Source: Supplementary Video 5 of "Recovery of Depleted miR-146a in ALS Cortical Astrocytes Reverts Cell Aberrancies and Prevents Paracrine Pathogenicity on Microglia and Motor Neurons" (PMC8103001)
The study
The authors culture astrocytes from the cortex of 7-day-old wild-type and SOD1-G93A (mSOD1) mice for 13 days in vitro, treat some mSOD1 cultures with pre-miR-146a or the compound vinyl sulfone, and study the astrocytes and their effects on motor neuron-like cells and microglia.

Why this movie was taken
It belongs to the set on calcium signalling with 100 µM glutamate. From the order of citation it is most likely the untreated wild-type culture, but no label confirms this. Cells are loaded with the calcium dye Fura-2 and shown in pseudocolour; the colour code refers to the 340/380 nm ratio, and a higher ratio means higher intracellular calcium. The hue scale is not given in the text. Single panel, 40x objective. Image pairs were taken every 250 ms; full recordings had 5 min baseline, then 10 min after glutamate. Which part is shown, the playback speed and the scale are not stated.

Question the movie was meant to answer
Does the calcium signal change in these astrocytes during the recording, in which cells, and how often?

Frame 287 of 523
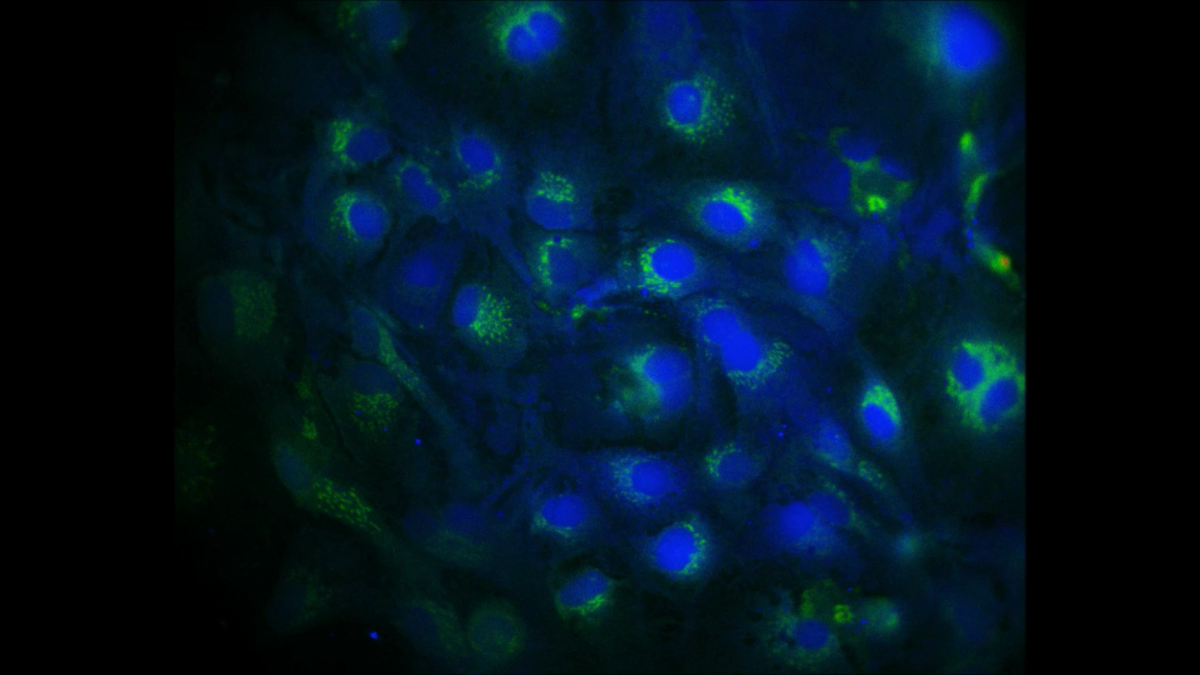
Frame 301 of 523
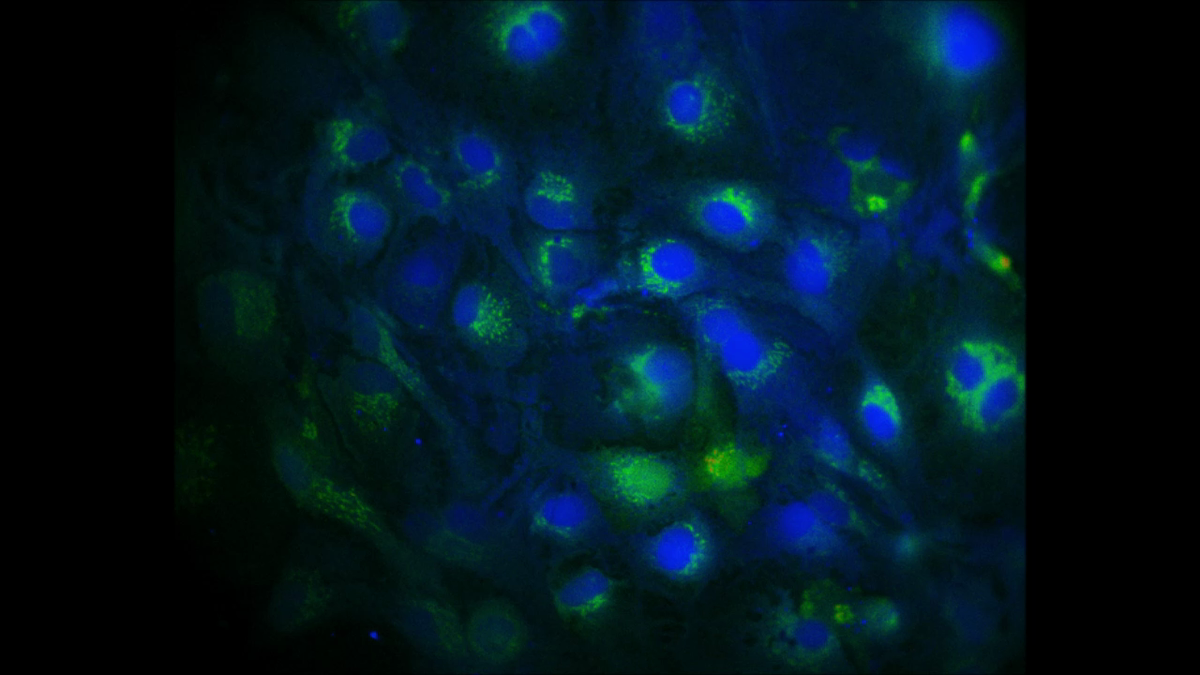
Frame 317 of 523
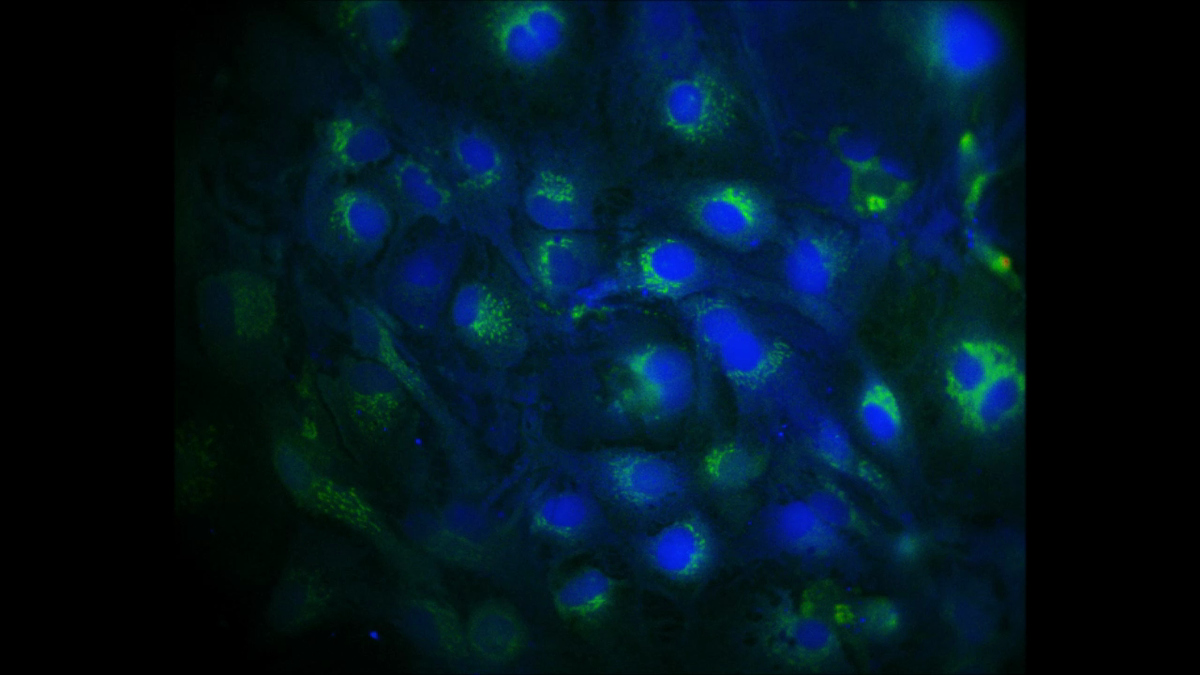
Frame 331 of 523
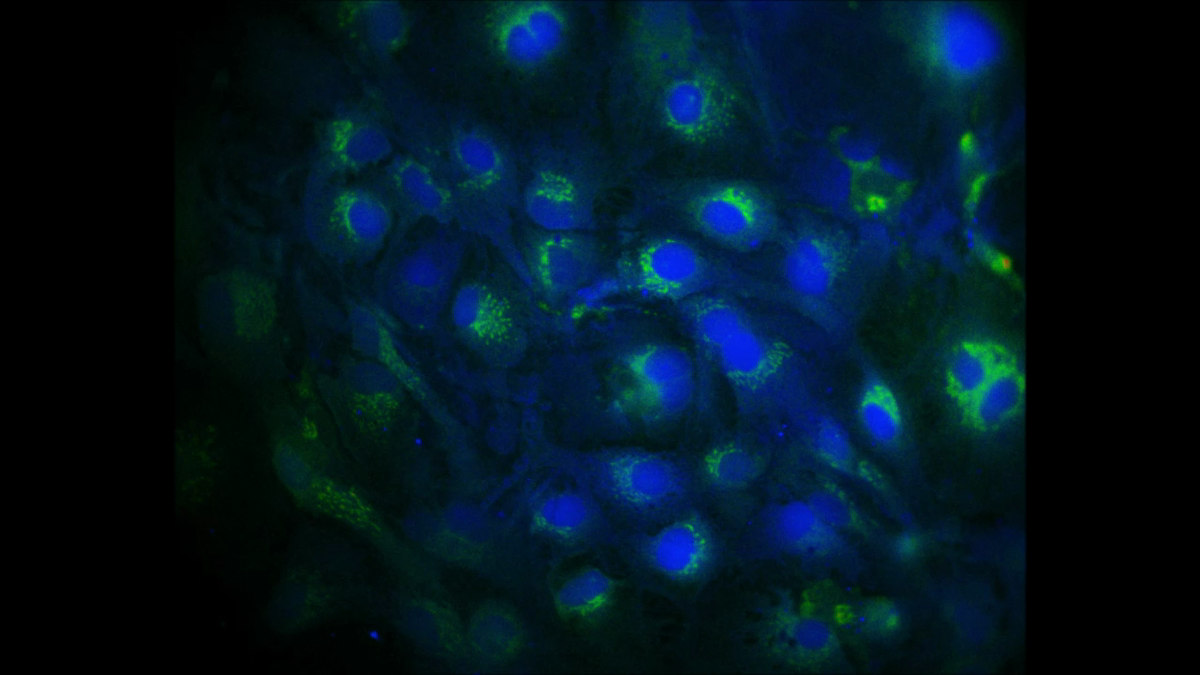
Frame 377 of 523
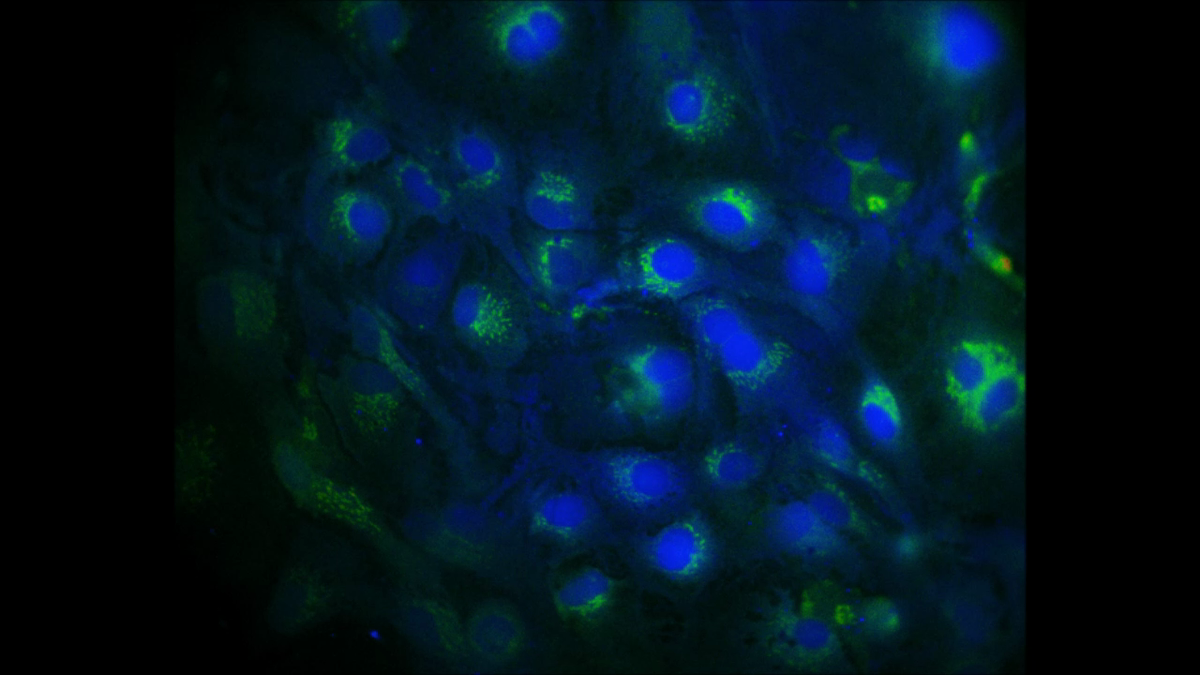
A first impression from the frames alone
Frame 301 may be a partly shared event rather than an isolated burst. Seen: the two adjacent astrocytes leave rest in the same image. In that image the large cell above them shifts slightly, and the thin cytoplasm toward the edge binucleate cell begins a weak shift that then lasts through about frame 366. The upper-edge cell rises again by 331. Earlier rises came one cell at a time, so this is the nearest the movie comes to coordination. Inference: a common stimulus reaching cells of different sensitivity, or a fast local wave hidden between images. If the clip does not evenly span the recording, glutamate could arrive here instead of near frame 174. Chance overlap remains possible, because most cells stay at rest.

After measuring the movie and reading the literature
Three touching astrocytes light up together once
Once in one glutamate-treated astrocyte culture, 2 clearly separate cells and probably a third beside them (of 34 cells scored) raised their calcium between one picture and the next, which fits a known kind of local cell-to-cell spread, though no spread was seen and a distant cell that seemed to join was already active before glutamate.

What cannot be tested comes first: there are no time stamps, no 250 ms frames and no blocker, so the cause and any direction of spread are unknown.

Frame 301 is image 21 of 35 source images, each held about 15 frames. In 1 event of 1 movie, 3 of 34 scored cells start there: A and B certainly, the large cell above probably. Ratio changes are about +0.15, +0.15 and +0.06, mostly gone in A and the large cell by the next image and a little later in B. It is the movie's largest jump. The large cell's rise is not a round halo, but it grades into B's process, so overlap remains possible.

The wider claim is weak. The thin cytoplasm near the edge rises at image 21 but gradually, peaks at image 24, is not scored as starting at 21, and had fired in Video 1, which shows the same field at baseline. The upper-edge cell rises at images 18, 23 and 28, with or without the trio. In all, 31 of 34 cells do not start at image 21.

Is the trio more than chance? By timing alone, no: three onsets in one image come up in 15 to 43% of shuffles. With real positions, 2 near pairs share an image where 0.21 are expected (p = 0.019). Without the large cell it is borderline (p = 0.056). The event was chosen before the test, so both are optimistic.

Glutamate arriving at 301 is unlikely. Video 1 is cited for baseline and Video 5 for glutamate, and drift and bleaching place Video 1 earlier with little gap. This is inference.

Best explanation, about 60%: a brief local link among touching astrocytes. At published wave speeds crossing about 15 um takes 1 to 2 s, hidden within an interval I estimate at 9 to 12 s. A shared local trigger fits equally well.

Firing is commoner from image 21 on: 8 onsets against 2 before. Figure 4E has several WT traces jumping near 537 s with more activity after. A 12 s interval aligns some later rises, but three events do not match, so it is only a possible plot of this event. The text found does not discuss coordination.

Nearest known work, PMC5640625 and PMC10419080, already shows calcium passing between, and correlated among, cultured astrocyte neighbours. Nothing new in kind remains. The firm side result is that Videos 1 and 5 show one field.

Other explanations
1. Chance overlap, about 20%. Without regard to position, three of 12 to 18 onsets in one image has p = 0.15 to 0.43, so timing alone proves nothing. With position, p = 0.019 with the large cell and 0.056 without it (threshold 0.03, image counts kept).

2. Common stimulus on cells of different sensitivity, about 15%. For: at threshold 0.03 there are 2 onsets in images 2 to 20 and 8 in images 21 to 35 (5 without the trio), and newly active area is larger after image 21. Against: 31 of 34 scored cells do not start at image 21, and later onsets are spread out.

3. Glutamate arriving at frame 301, about 3%. Video 1 shows the same field and comes before Video 5 by drift and bleaching; the paper cites Videos 1-4 for baseline and 5-8 for glutamate. No time stamp proves when glutamate arrived.

4. Artefact, about 2% for A and B (drift under 0.5 px, field step 0.007). For the large cell alone, spill or overlap is about 25%.

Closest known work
Nearest: PMC5640625 (opened, passages). Mechanically started calcium waves in Fura-2-loaded cultured astrocytes reach adjacent cells via gap junctions and farther ones via ATP, at 9 to 23 um/s. Same: neighbours rising together. Differs: touched cells and a resolved wave.

PMC10419080 (opened, passages): correlated calcium dynamics between neighbouring mouse cortical astrocytes, 2 frames per s. Differs: no glutamate; network statistics.

PMC3066169 (opened, passages): Fura-2 in rat cortical astrocytes given glutamate or serotonin. Differs: cell-by-cell responses.

PMC4060415 (abstract only): review; astrocyte waves through gap junctions can activate several cells simultaneously.

Left as new: nothing in kind; only this instance in this field.

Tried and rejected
Round optical halo for the large cell: not supported, but overlap with B's process remains. Drift, repeated frames, field-wide steps: checked, do not explain A and B. Video 5 as the whole 15 min: rejected, Video 1 is the same field and earlier. Video 5 spread over 600 s (about 17 s per image): disfavoured, as it predicts about twice the bleaching per image seen, assuming constant light; the slope over all 35 images (-0.129) is steeper and would fit a longer interval, but it is mixed with the later ratio rise. Timing-only shuffle: against clustering. Position shuffle: for clustering with the large cell, borderline without. The scorer finds the visible single rises: upper-edge cell at 18, 23, 28 and Video 1's events at 2 and 21, but it misses slow rises such as the thin cell at 21 and botleft2. A counterpart to the 350 s spike of Figure 4E: none in images 3 to 7.

